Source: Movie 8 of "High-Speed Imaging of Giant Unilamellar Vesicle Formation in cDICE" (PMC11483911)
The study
Cell-free work on making giant unilamellar vesicles (GUVs). In cDICE, a capillary injects aqueous solution into a lipid-in-oil layer in a rotating chamber; water-in-oil droplets are driven outward by centrifugal force towards an oil–water interface. The authors built a high-speed microscope to film this.

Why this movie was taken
To view the region where droplets meet the interface between the lipid-in-oil dispersion and the outer aqueous solution. It is bright-field transillumination, camera above the chamber, light below; no fluorescent marker, one panel. Default conditions are DOPC in silicone/mineral oil, a 100 µm capillary, 1900 rpm, 25 µL/min, and G-buffer with 18.5% OptiPrep inside; this movie's exact settings are not stated. The frames do not label the oil and water sides. The printed clock runs from 206.365 to 207.155 s, about 3.2 ms per frame. No scale bar is visible.

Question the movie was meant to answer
What can be seen at and near the oil–water interface during cDICE, and how do any droplets there look and behave over time?

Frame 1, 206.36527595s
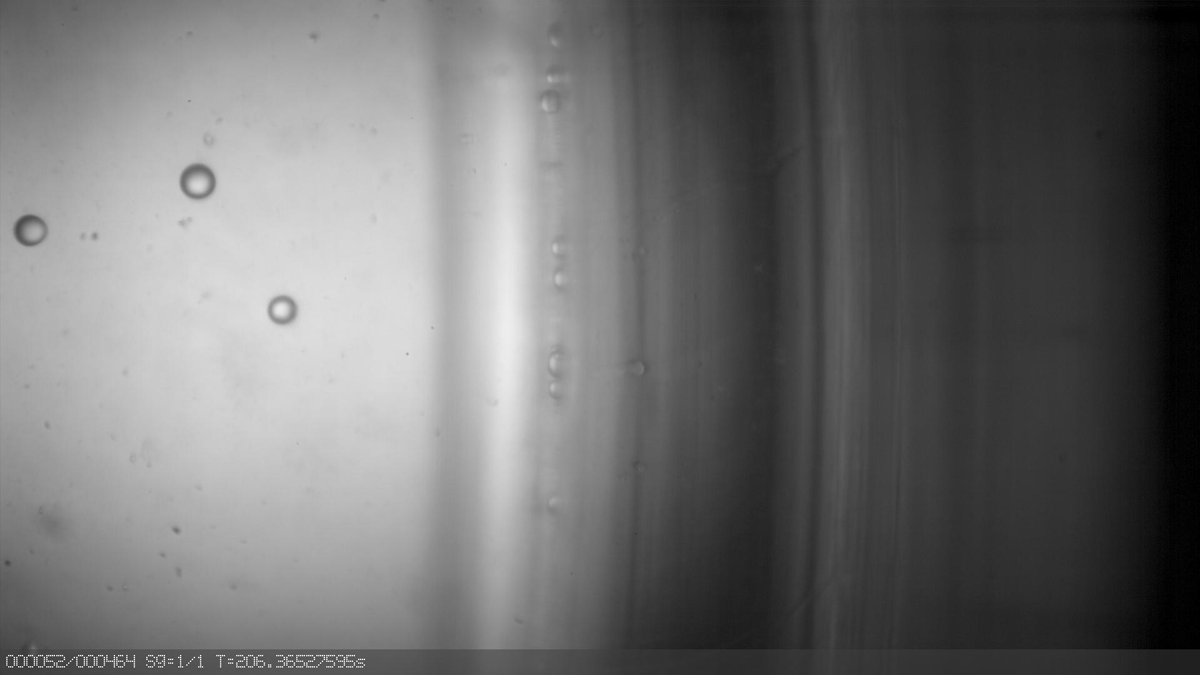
This is a cell-free system that builds membrane compartments. Aqueous solution injected into spinning lipid-in-oil breaks into droplets, and phospholipid, DOPC by default, adsorbs to each droplet surface as a monolayer, tails toward the oil. A second monolayer lines the boundary between the oil and the outer aqueous phase. The denser droplets are driven outward, and in the intended process each one drains the oil film at that boundary, crosses it and is wrapped by the second leaflet, leaving as a bilayer-bounded GUV. The movie asks whether droplets cross promptly, wait or fail there.

At this moment droplets are present both away from the boundary and apparently at it. The bands bow to one side, so that side is probably outward, making the bright region the likely oil side. Three isolated round bodies there have thick dark rims, as expected of water droplets in oil of different refractive index. Farther out, smaller, fainter bodies line up in an arc along the first bands, with a few on a second, which suggests droplets held at an interface. Vesicles remain possible, since bright field cannot resolve one leaflet from two. The several bands may include meniscus or chamber-wall optics, so the exact interface is uncertain. The close-up of the outermost region shows no distinct vesicles, but poor light there could hide them.

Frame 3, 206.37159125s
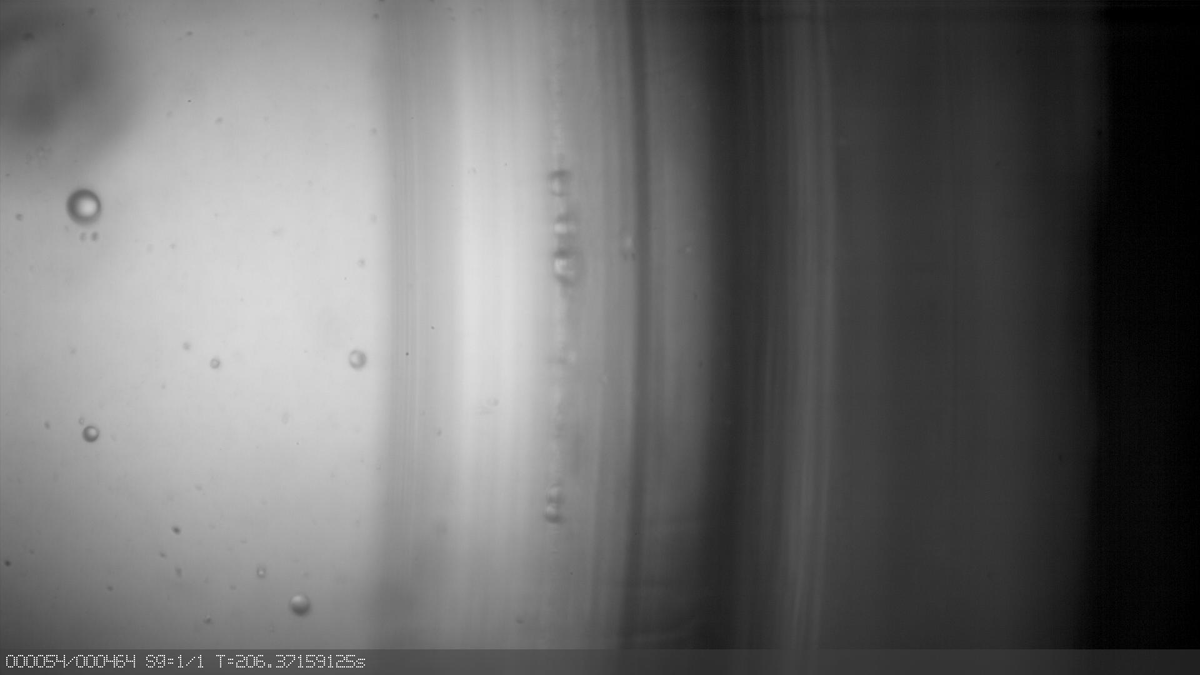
The droplet population at the boundary differs from sector to sector, but its radial position holds. At the default 1900 rpm, one turn takes about 31.6 ms, so these frames, 3.2 ms apart, would sample the chamber roughly every tenth of a turn. The abrupt replacement of droplets therefore most likely reflects different droplets carried past, not droplets that moved, burst or crossed.

The boundary row lies at nearly the same radius in every sector: a well-filled line of about eight bodies passes first, then two sparse clusters. Meanwhile the outermost dark edge lies farther inward. The liquid boundary may be centred on the rotation axis while the chamber wall is slightly eccentric. This strengthens the idea that droplets collect at a real interface where outward drive meets resistance, probably from interfacial tension and the undrained oil film. Free droplets inward vary in size, consistent with uneven breakup or merging. How long any one droplet waits, and whether it gains a second leaflet, remains unseen.

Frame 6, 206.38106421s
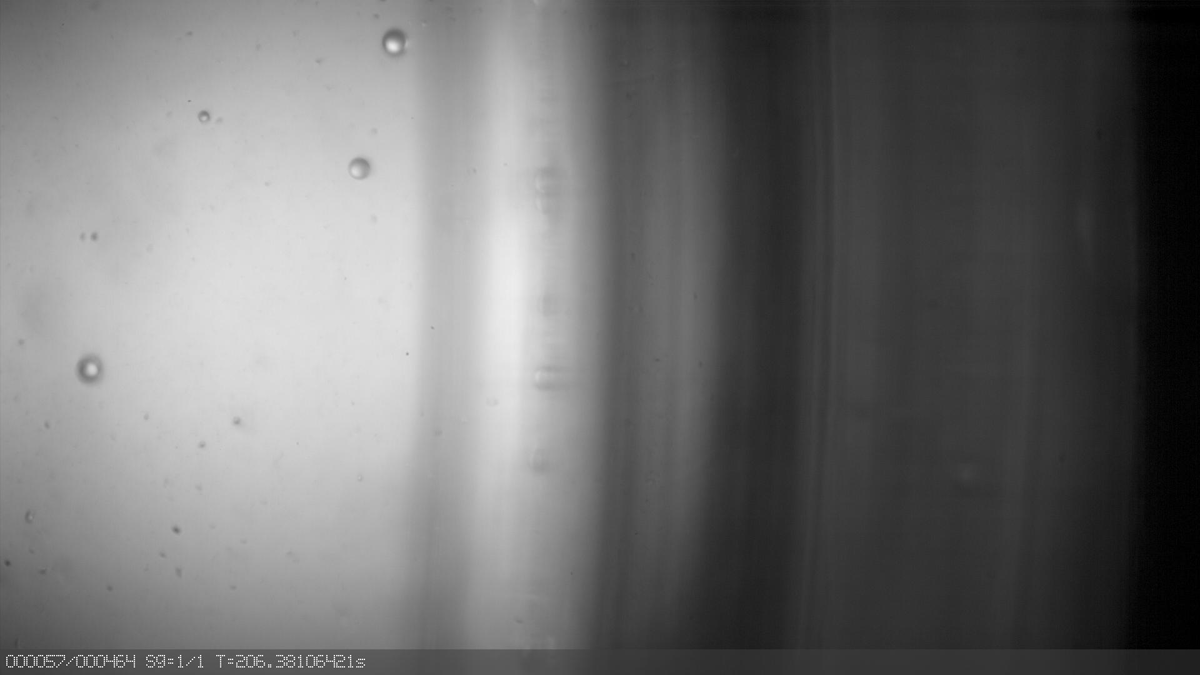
Droplets still gather along one narrow arc as about another third of a turn passes, if the chamber runs at the default 1900 rpm. Each frame probably brings new droplets into view, so the change from a crowded row to four or so faint bodies reflects uneven loading around the chamber, not crossing or bursting. The row keeps nearly the same radius, while the outer dark edge and neighbouring shadows swing back outward. That favours a liquid boundary centred on the axis inside a slightly eccentric chamber, with droplets probably held there by tension and an undrained oil film.

Some row bodies look stretched or repeated radially, probably by refraction at the curved meniscus, so their shapes cannot establish deformation, fusion or bilayer wrapping. Free droplets in the probable oil remain crisp and round, one now close to the first shadow. Two faint smears lie farther out; they could be vesicles, but wall marks are equally possible. No transfer is seen.

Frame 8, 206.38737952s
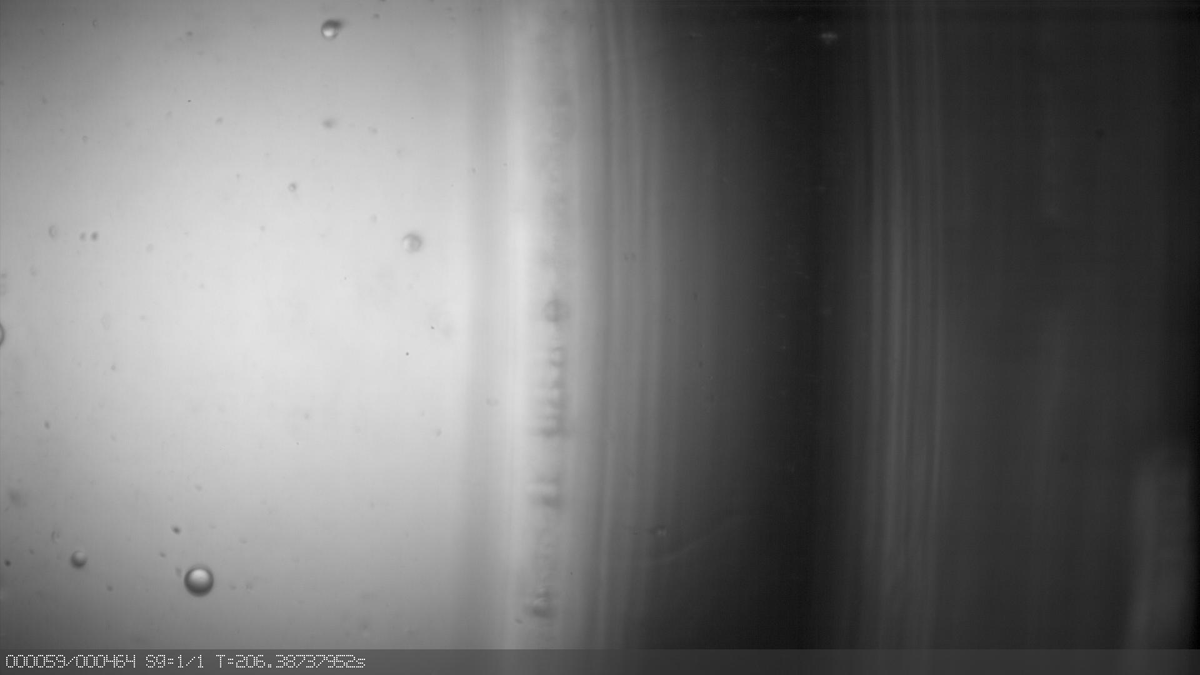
Droplets again crowd the boundary as another fifth of a turn passes, assuming 1900 rpm. Closely spaced bodies fill part of the row, separated by thin dark divisions. If these are real droplets rather than repeated refracted images, their close packing without obvious merging suggests that DOPC monolayers help keep them from coalescing while they wait. The uneven loading still fits different sectors passing, not a surge of arrivals.

The row holds its radius while the inner shadow and outer dark edge swing outward together. One droplet overlies that shadow midway through the interval, short of the row, so the shadow is probably chamber optics and the row the better marker of the interface.

Many tiny inward specks stay fixed while the droplets change, so they are probably dirt on the optics; the larger bodies are the droplets, and these do vary in size. Faint oblique streaks and an outer pale patch do not identify vesicles, and no crossing is seen.

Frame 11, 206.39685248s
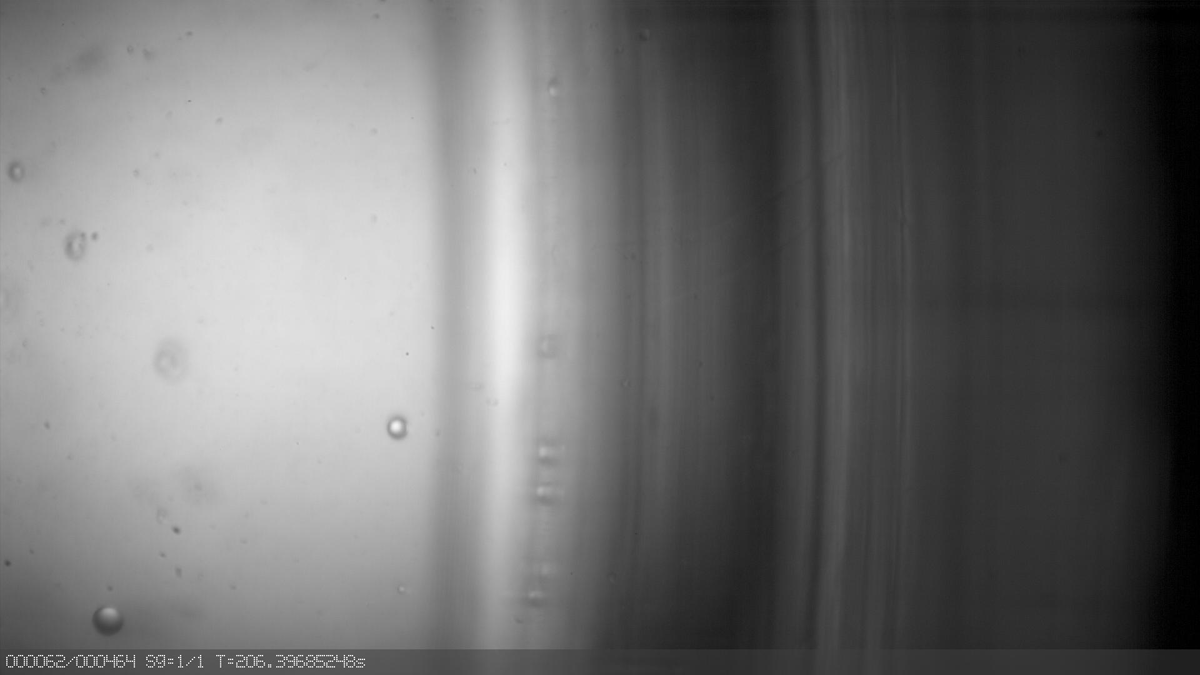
Droplets at the boundary stay there for at least one turn. The chamber has now gone almost once round since the first view, if it runs near 1900 rpm, so part of the same sector is back, displaced by about two-thirds of the field along the rim. The row body that lay nearest the trailing end of the first view reappears with that displacement at nearly the same radius, and a small body just beyond the row returns with it. The row therefore turns with the chamber and probably holds for 32 ms or more, as expected if tension and an undrained oil film resist the outward drive. The large free droplets of the first view would now lie outside the field, so their absence says nothing about crossing.

Over the last three frames the row thins from crowded clusters to about six small, separated bodies, which reflects uneven loading around the interface.

The free droplets differ in sharpness as well as size: one is crisp with a bright centre, while others are pale, blurred rings. They probably lie at different depths in the oil, so blur alone does not make them vesicles. Vesicle release remains unobserved.

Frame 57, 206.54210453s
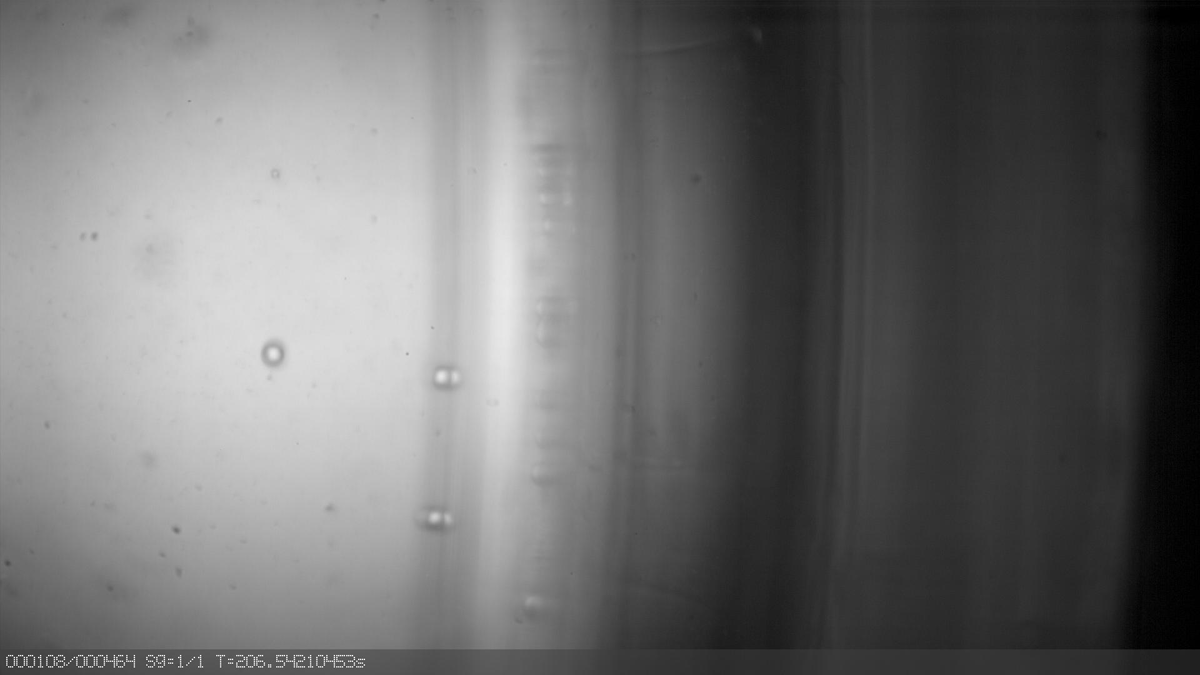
Droplets still wait along the boundary about 145 ms and 4.5 turns later, so the interface has neither cleared nor visibly become blocked. During the latest turn part of one sector leaves and comes back, displaced by about two-thirds of the field along the rim. A cluster in the row returns at its old radius, and one body just inward of it appears to have joined the row. Both the holding and the arrival are therefore visible over one turn, although total waiting time is not. The free droplets of a turn ago would now lie outside the field.

Two droplets overlie the inner shadow, both with highlights split radially. Refraction there explains this better than two pairs caught fusing.

Beyond the row, a small bright body ends a thin, inward-trailing line. The same body and line were in view one turn ago, and the body has since moved outward by nearly two free-droplet diameters while the bands around it barely shifted. A wall scratch would not do this, and an oil drop in water would be driven inward. The body is therefore probably a transferred droplet or vesicle, heavy with OptiPrep and trailing oil or lipid, though dense lipid debris is possible. Its crossing is not captured, and no bilayer is resolved.

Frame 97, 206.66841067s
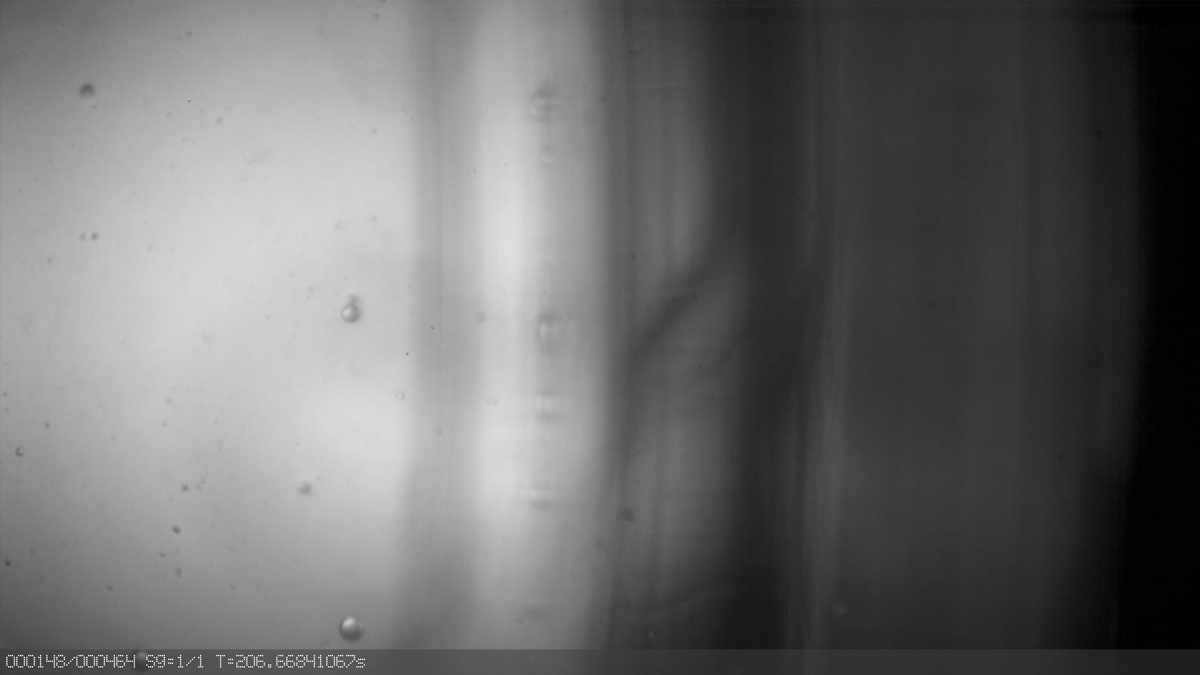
Droplets remain held at the boundary about four turns later: some five separated bodies occupy the row at nearly its former radius, fewer than before. That does not measure crossing, because a different sector is in view. During the latest turn two row bodies return along the same arc, about two-thirds of the field along the rim, and part of the row also resembles the same sector seven turns, or 0.22 s, earlier. One small free droplet comes back about two of its own diameters farther out. The droplets in the oil are thus still driven outward while those in the row stay.

A dark oblique fold beyond the row also returned, displaced by somewhat more than a third of the field, and a similar fold was there seven turns earlier. It keeps time with the chamber, and its blur and smaller displacement suggest that it lies out of focus. A chamber feature is likeliest; it is too large and irregular to be one vesicle.

In the oil, a droplet overlaps a smaller body, and other close pairs pass without visible merging. That fits DOPC monolayers slowing coalescence, although overlap in depth could look the same. A thin radial trail beyond the row persists over the turn, but no bilayer-wrapped vesicle is identifiable.

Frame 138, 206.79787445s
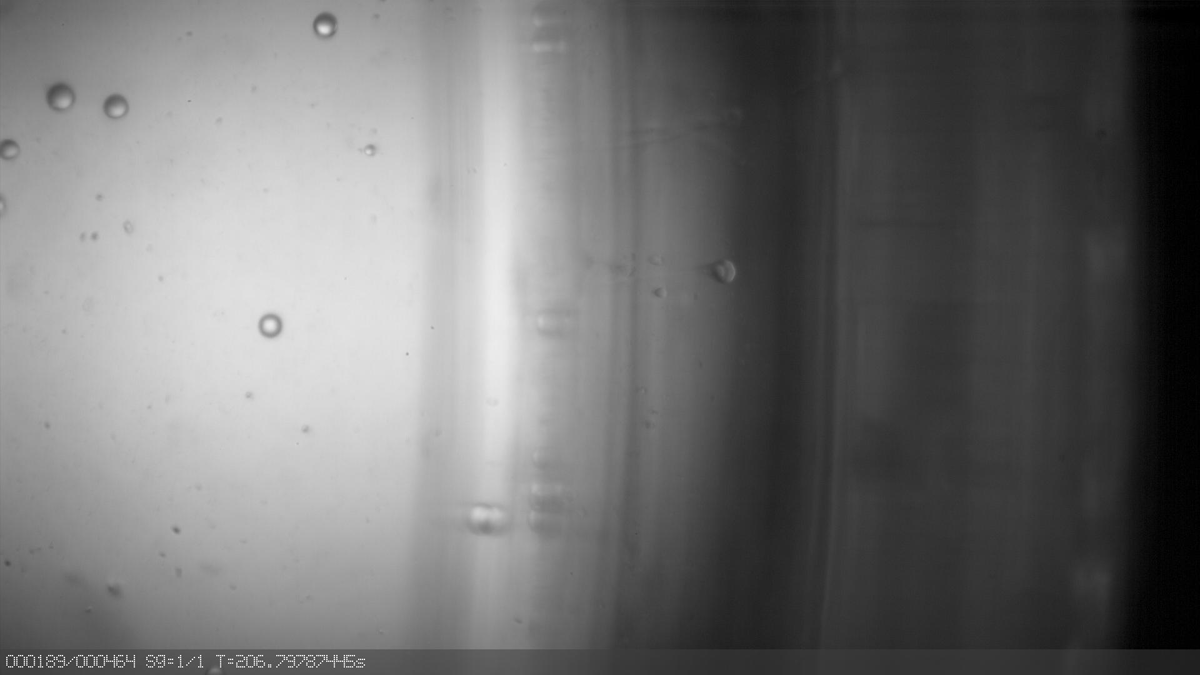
Droplets are still arriving and being held at the boundary about four turns later, with no sign of clearing or blockage. One free droplet returned during the latest turn about two diameters farther out, and another sits just inward of the row and probably has yet to reach it. Part of the row matches the same sector seven turns, or 0.22 s, earlier, so some droplets have probably waited that long, while other places have emptied or filled. The oil here carries more crisp droplets than the last view, but counts vary as much between sectors within one turn, so this is not a surge in supply.

During the latest turn, some row bodies appear as half-domes, round inward and cut off outward. Droplets pressed against an undrained oil film could look like this, though meniscus refraction could hide their outer halves.

Beyond the row, two tailed bodies moved outward over the latest turn, one by about one free-droplet diameter and the other by nearly two. They travel through the liquid, so they are probably transferred droplets or vesicles trailing oil or lipid. A larger rimmed body lies outward of a faint trail and several tiny bodies, but these were already there seven turns earlier without it. They are probably residue that turns with the chamber, not material this body shed. Neither crossing nor a bilayer is resolved.

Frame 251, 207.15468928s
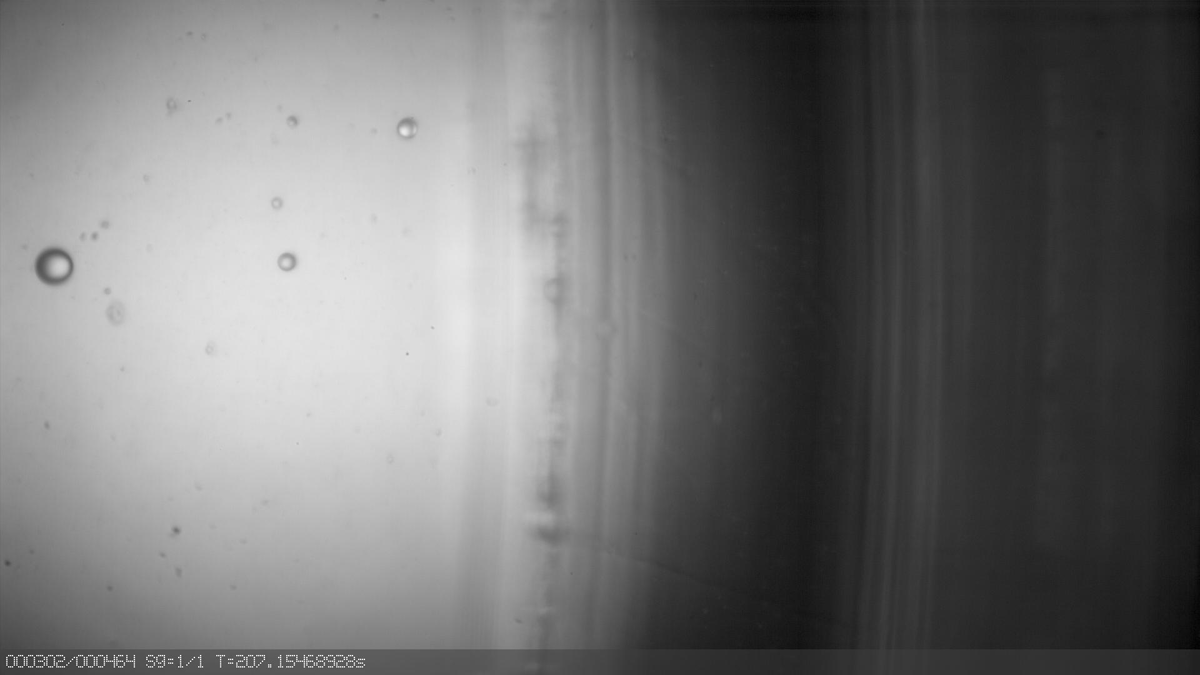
Droplets in the oil are still being driven outward. During the latest turn, a small group of crisp droplets disappears and returns about 32 ms later in nearly the same arrangement, displaced together by about half the field along the rim. The two larger ones come back roughly two diameters farther out, while smaller companions move out less. Size-dependent drift is what centrifugal drive against viscous drag predicts for dense droplets in oil [PMC12281611], and it means that large droplets overtake small ones on the way to the boundary.

At that pace, the leading droplet would reach the boundary within a few turns. Yet after eleven turns, the row is no thicker: it looks crowded and smeared here but has separated bodies in other sectors. Steady arrival without buildup suggests that droplets eventually leave by crossing, bursting or merging, although uneven loading could hide modest accumulation.

Beyond the row, one passing body looks lumpy, so a lipid aggregate or debris is as likely as a vesicle. No crossing or bilayer is visible.

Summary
In this cell-free system, water droplets in spinning lipid-in-oil should acquire a DOPC monolayer, move outward, and gain a second leaflet on crossing into the outer aqueous phase as GUVs. The movie shows approach and holding. From 206.365 s, round droplets occupied the probable oil side, while smaller-looking bodies lined an arc at nearly constant radius. Crowded and sparse stretches alternated as sectors passed. The chamber turned once in about 32.0 ms (near 1870 rpm), so part of each sector returned after ten frames and nearly all of it after 71. Free droplets re-identified after one turn (29 matches) had all moved outward, larger ones faster, as centrifugal drive against viscous drag predicts [PMC12281611]. The row instead stayed: in the first third of the movie, its pattern was recognisable seven turns (0.22 s) later in over half of the comparisons, against 6% or fewer at mismatched times. It stayed populated to 207.155 s without thickening. Beyond the row, bodies with inward trails moved outward turn by turn. No droplet was resolved passing through the boundary, and no bilayer was identified.

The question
The movie answers partly. Droplets of varied size drift outward through the probable oil side and collect in a row that probably marks the interface, where they look fainter, half-domed or radially distorted. Between 206.368 and 206.400 s, one free droplet moved outward to the row's inner edge within a turn while its neighbours held their spacing. Many row droplets then wait for at least 0.22 s, co-rotating with the chamber. How long they wait in total, and how often they cross or burst, cannot be measured. Refraction, poor light outward and unlabelled phases leave the exact interface and any vesicles uncertain.

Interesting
First, droplets pause at the interface for many turns, yet the row does not visibly thicken over 0.79 s. Slow oil-film drainage could limit crossing, balanced by eventual loss through transfer, bursting or merging. Confidence is high for holding, low for balance. Filming in a co-rotating frame, with dye inside droplets and varied speed or oil viscosity, would measure total waiting times and fates.

Second, a crowded group in the row at 206.387 s was still a row of separate bodies seven turns later. DOPC monolayers may prevent coalescence while droplets wait. Confidence is moderate, since refraction can repeat images and contacts were not resolved. Varying lipid concentration and mixing droplets carrying two dyes would test this.

Third, bodies with inward trails beyond the row, as at 206.511–206.542 s and 206.766–206.798 s, moved outward by one to two free-droplet diameters per turn. Wall marks would not, and oil drops in water would be driven inward. They are probably transferred droplets or vesicles pulling oil or lipid threads. Confidence is moderate for transfer, low for a bilayer, since dense lipid debris is possible and some tiny bodies and trails there do only turn with the chamber. Labelled lipid and oil, a membrane-pore assay on collected vesicles, and a droplet-free control would distinguish these.

